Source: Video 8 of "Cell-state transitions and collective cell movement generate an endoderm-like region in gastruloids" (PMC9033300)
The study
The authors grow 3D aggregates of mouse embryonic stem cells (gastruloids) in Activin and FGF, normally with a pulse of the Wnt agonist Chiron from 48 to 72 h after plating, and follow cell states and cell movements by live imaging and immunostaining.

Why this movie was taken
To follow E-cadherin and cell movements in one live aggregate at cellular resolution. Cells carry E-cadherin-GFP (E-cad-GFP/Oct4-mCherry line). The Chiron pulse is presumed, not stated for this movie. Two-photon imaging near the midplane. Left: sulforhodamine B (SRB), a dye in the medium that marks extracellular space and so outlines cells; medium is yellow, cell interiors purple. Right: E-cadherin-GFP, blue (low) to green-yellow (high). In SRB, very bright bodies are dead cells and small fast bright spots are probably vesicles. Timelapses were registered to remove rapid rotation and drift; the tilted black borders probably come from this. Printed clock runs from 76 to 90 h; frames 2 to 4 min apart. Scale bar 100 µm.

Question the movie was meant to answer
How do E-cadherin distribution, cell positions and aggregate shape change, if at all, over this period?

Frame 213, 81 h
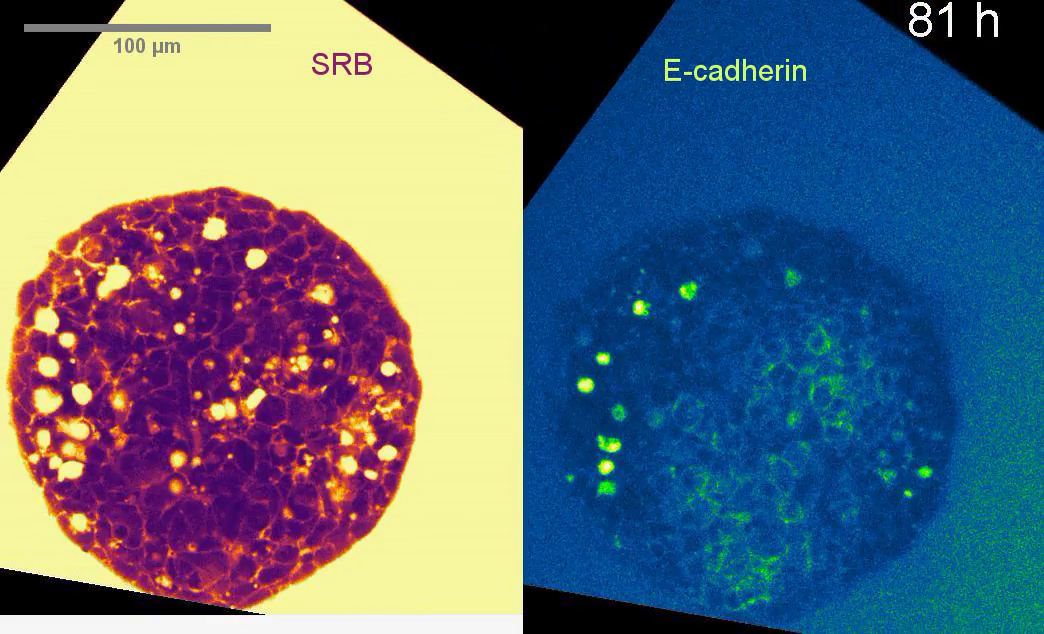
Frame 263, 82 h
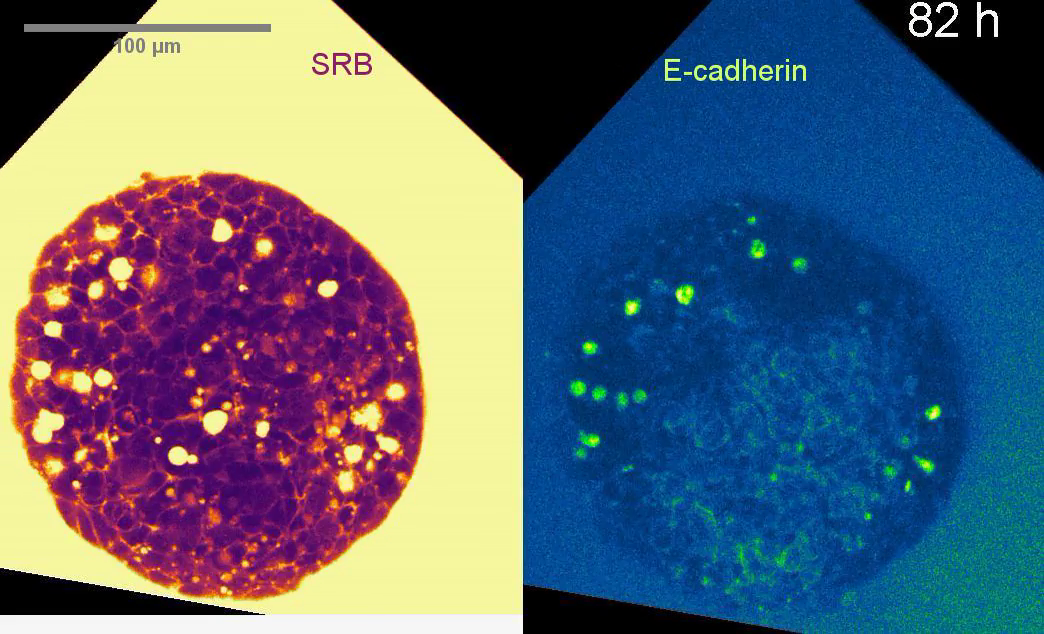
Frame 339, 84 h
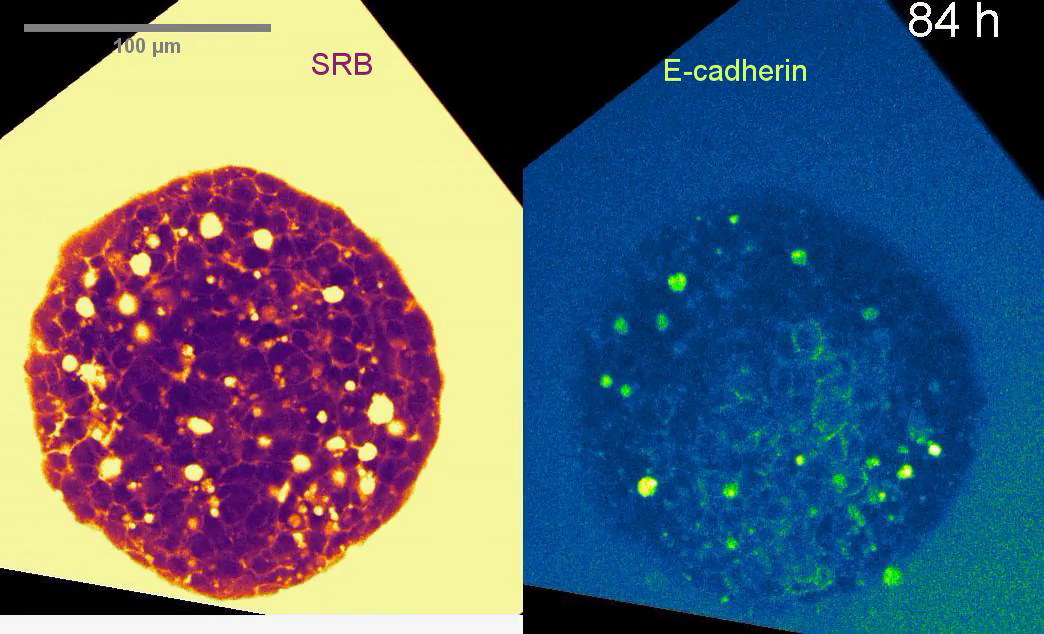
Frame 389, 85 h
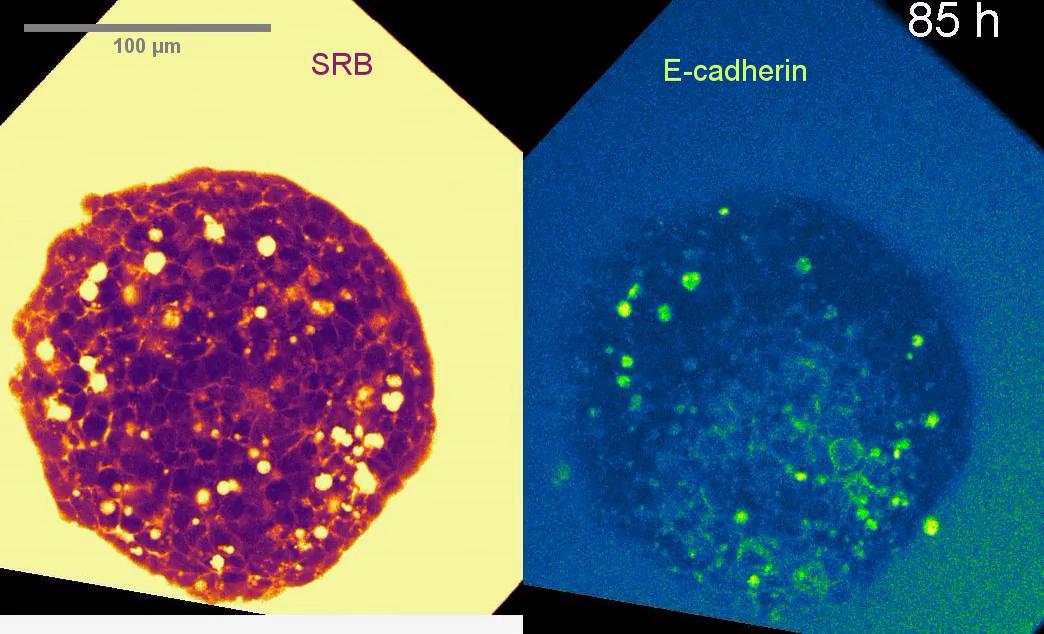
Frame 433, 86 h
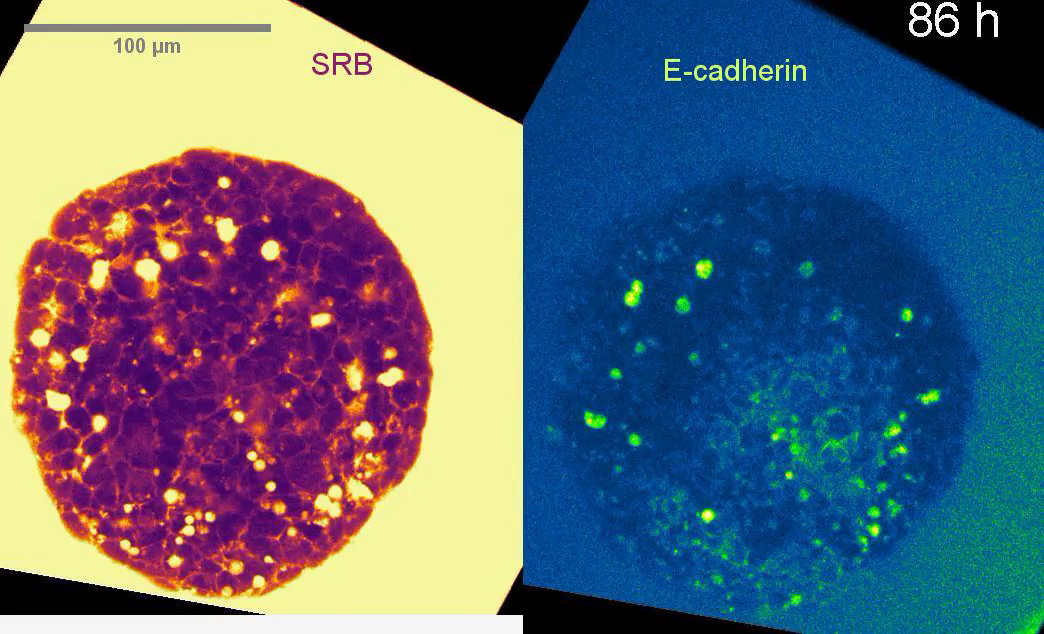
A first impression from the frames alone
The flow axis appears in a weak early bout, lapses, then returns along the same axis hours before elongation. Around 80 h the interior drifts toward the marginal group's pole at about 2 µm/h while both flanks move back. From about 84 h the same pattern returns and persists at 3 to 5 µm/h in the interior and 4 to 8 µm/h on the flanks. The late long axis lies along it. The tissue may therefore choose its axis while two E-cadherin groups still exist and the outline is round. Inference: an early mechanical bias could help place the pole, instead of a finished pole driving the flow. One aggregate cannot separate these.

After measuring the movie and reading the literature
Early gastruloid flow may pause before strengthening
In two still-round balls of mouse stem cells, a weak two-way flow appears roughly along the future body axis hours before lengthening and may pause before it strengthens, but E-cadherin is already lopsided in the one ball where it was measured, so flow cannot be said to come first.

What cannot be shown comes first. The first reader suggested that flow chooses the axis before the E-cadherin pole is complete. That needs many aggregates, 3D tracking and a perturbation; none is available. What can be checked is the timing.

Cells in the middle of this aggregate stream toward the future tip while cells at the sides move back. After removing drift and rotation, the strong form of this flow is clear: from 84 h all 14 half-hour means point to the late pole, at 4-6 µm/h between interior and flanks. A weaker flow of the same sign exists at 79.5-82 h, above zero in 5 of 6 fits, while the outline is round. It involves the interior and left flank only, and is slower than the first reader wrote.

The pause is uncertain here. My values fall to 0.8 µm/h at 82-83.4 h, but 0 of 6 fits separate bout from lapse, one channel shows none, and 0 of 4 tests reject a steady rise with noise. The authors' velocity field of the same recording, Video 16, does show the dip (p = 0.006). Video 12, the only other movie opened that begins round, shows it in my own measurement: 4.0, then 0.9, then 4.6 µm/h, p = 0.009. Image matching does not worsen during either dip, yet a single plane cannot exclude tilting. So on-axis flow before elongation is seen in 2 of 2 aggregates; a pause is supported by my measurement in 1 of 2.

The idea that flow comes first does worse. E-cadherin is off-centre from the first hour, the later pole side keeps its level, and the other group fades between 77 and 82 h. In the paper's Figure 1F, 14 aggregates show E-cadherin polarization rising from 72 h, ahead of shape. The earliest flow does not point along the final axis: about 45° off here, about 90° off in Video 12. At 79.5-82 h flow may be closer to the final axis than E-cadherin is, but the angle is poorly known.

The source paper already reports flow toward the tip before the tip exists, with 78 and 85 h panels in Figure 4A. PMC11607688 reports opposite flows as the T pole emerges. What may be new is the off-axis start followed by a pause and restart, in at most two aggregates, with its cause untested.

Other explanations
1. A true stop and restart. For: Video 12, p = 0.009 and 2 of 3 lags; Video 16, p = 0.006. Against: 0 of 4 of my tests in the main movie. About 50%; compatible with the main explanation.

2. Slow random fluctuation of a growing flow. For: main movie fits it in 4 of 4 tests, and 76-78 h amplitude is as large as the bout in some fits. Against: Video 12. About 35%.

3. Out-of-plane motion or tilt makes the dip. For: one plane; the upper-right group dims at that time. Against: no loss of correlation at the dip in either aggregate. About 20%; needs 3D data.

4. Registration, rotation or dead bodies. Against: rigid motion removed, small residual rotation, same with bodies kept. Under 5% for the late flow, about 10% for the early one.

5. Flow places the pole (first reader). For: at 79.5-82 h flow is near 0-15° while the E-cadherin offset is 42-31°. Against: E-cadherin is asymmetric from the first hour; the early flow angle is wide (intervals span -115 to +23° across six fits, one excluding 0°); the earliest flow points elsewhere in 2 of 2 aggregates. About 10-15%.

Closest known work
Nearest, opened: PMC9033300 (source). Same recording, same flow and axis, before the tip. Left as new: the pause and restart, and the off-axis start.

PMC11607688 (opened): optical flow on T-GFP shows opposite flows as the T pole emerges and says they could enhance polarization; asymmetry is already under way before the Chiron pulse. No pause in the passages read.

PMC13752376 (opened by keyword): tissue streams during elongation; different question. PMC12621816 (opened by keyword): no flow passages matched. PMC10866519: abstract opening only, elongation by crawling and differential adhesion.

Gsell et al. 2023 (bioRxiv), 'Marangoni-like tissue flows enhance symmetry breaking of embryonic organoids': seen only as a citation, not available to me; it may already contain flow time courses.

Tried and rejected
Eight-image lag: late flow underestimated, early sign unstable. E-cadherin-channel flow: no lapse and noisy early. Raw E-cadherin centroid: biased by a background gradient, so repeated with high-pass and puncta masked. Early ellipse axis: outline too round and cropped. First Video 12 bootstrap returned nothing and was rerun. Windows for Video 12 in a check were chosen after seeing; a check replaces them with a search over all windows. Three searches did not return Gsell et al.. Not possible here: 3D tracking, unpulsed controls, early myosin perturbation, many aggregates from 72 h.

